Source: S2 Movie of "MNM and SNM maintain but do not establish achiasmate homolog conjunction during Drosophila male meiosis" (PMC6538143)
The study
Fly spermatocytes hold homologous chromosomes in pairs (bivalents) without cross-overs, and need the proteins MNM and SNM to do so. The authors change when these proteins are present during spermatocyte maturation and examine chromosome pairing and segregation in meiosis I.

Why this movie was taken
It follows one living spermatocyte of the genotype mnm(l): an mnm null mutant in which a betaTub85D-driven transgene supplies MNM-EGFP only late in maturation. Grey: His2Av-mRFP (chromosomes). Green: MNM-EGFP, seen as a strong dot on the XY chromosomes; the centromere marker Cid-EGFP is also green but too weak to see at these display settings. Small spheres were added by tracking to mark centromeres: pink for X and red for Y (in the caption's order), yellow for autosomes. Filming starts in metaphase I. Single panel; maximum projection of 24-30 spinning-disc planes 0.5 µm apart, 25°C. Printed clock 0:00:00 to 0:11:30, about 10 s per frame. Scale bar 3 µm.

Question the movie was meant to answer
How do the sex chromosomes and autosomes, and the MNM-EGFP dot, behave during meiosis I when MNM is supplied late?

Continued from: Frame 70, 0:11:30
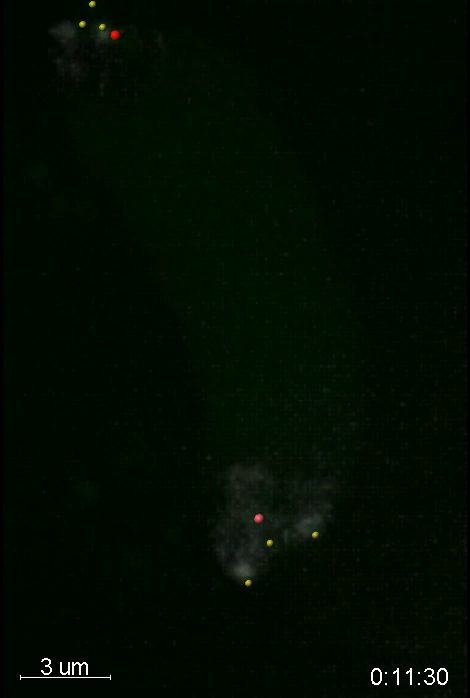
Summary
Male flies make no crossovers, so a protein linkage containing MNM and SNM must hold homologs together while kinetochores pull them toward opposite poles, and must then let go. In this spermatocyte, the late-supplied MNM-EGFP forms one focus between the X and Y centromeres. From 0:00 to about 7:10 these stay mostly 1.9-2.4 µm apart, reaching 2.7 µm at 5:40 and then shortening without the joint breaking. Six autosomal centromeres meanwhile move largely independently, as expected for univalents. Probable chromosome 4 runs poleward alone by 0:30, neighbours beside Y separate, and other autosomes travel poleward or drift back, as the X-side pair does by 4:10. From about 5:10 to 7:00 the outermost centromeres spread from about 10.5 to 15.5 µm while XY stays joined and its MNM signal holds steady. Between 7:10 and 7:50 the focus stretches into a streak and dims as X and Y part; by 8:10 it has split. The sex chromosomes then move to opposite groups by 10:00, mostly by approaching their poles, and residual MNM-EGFP fades. By 11:30 each group holds one sex chromosome and three autosomal centromeres.

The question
The movie answers this clearly for the sex chromosomes and partly for the autosomes. Late MNM accompanies an X-Y link that stays bi-oriented under tension (0:00 to 7:10), opens at anaphase (7:20-8:10) and allows X and Y to disjoin (8:30-10:00). The MNM-EGFP dot persists as a single focus, stretches, splits and fades, on X by 9:20 and on Y by about 11:30. The autosomes behave as unpaired univalents from the first frame (0:00, 0:30, 1:40, 2:50, 5:10). In mnm mutants, bivalents can survive to nuclear envelope breakdown and fall apart in prometaphase, after which univalents shuttle between pole and equator [PMC5957430]. Since filming starts in metaphase, autosomes here may never have been joined by late MNM, or their links may have failed earlier. Their final three-to-three distribution may be chance because partners are not identified. One cell cannot show that late MNM caused the XY link or how often autosomes fail: a companion movie of the same genotype shows chromosomes in a compact plate, with normal meiosis I, so late MNM does not always leave autosomes unpaired.

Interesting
First, X's tracked centromere jumps back about 0.8 µm within 10 s (5:40-5:50) while the focus stays single and hardly changes shape. The linked chromatin may be elastic, with X's kinetochore fibre briefly slackening. Confidence is low, since a tracking correction is possible. Faster imaging with labelled microtubules, or laser cutting of one fibre, would test it.

Second, MNM-EGFP divides between X and Y and outlasts their separation, longer on Y. Opening the joint may therefore not require complete MNM removal, perhaps because another linker component, UNO, is cut by separase [PMC7529252]. The persistence is clear, and streaks on separating sex chromosomes also appear in the companion movie. Bleaching is an unlikely cause of the fading, because the focus kept its brightness until 7:10; the X-Y difference is less certain because of depth. Quantifying MNM with SNM or UNO, with and without separase-resistant UNO, would test this.

Third, univalents spread poleward before XY releases (5:10-7:00), and anaphase proceeds despite many univalents. In other spermatocytes, MNM loss from XY begins as autosomes start moving steadily poleward [PMC7529252]; here the spread precedes any MNM loss, which favours sliding of unrestrained univalents in late metaphase. The order is fairly clear; the cause is not. Exit from meiosis I is delayed but not blocked in mnm mutants [PMC5957430]. Imaging spindle poles, a checkpoint protein and cyclin B together would distinguish sliding, elongation and early anaphase.

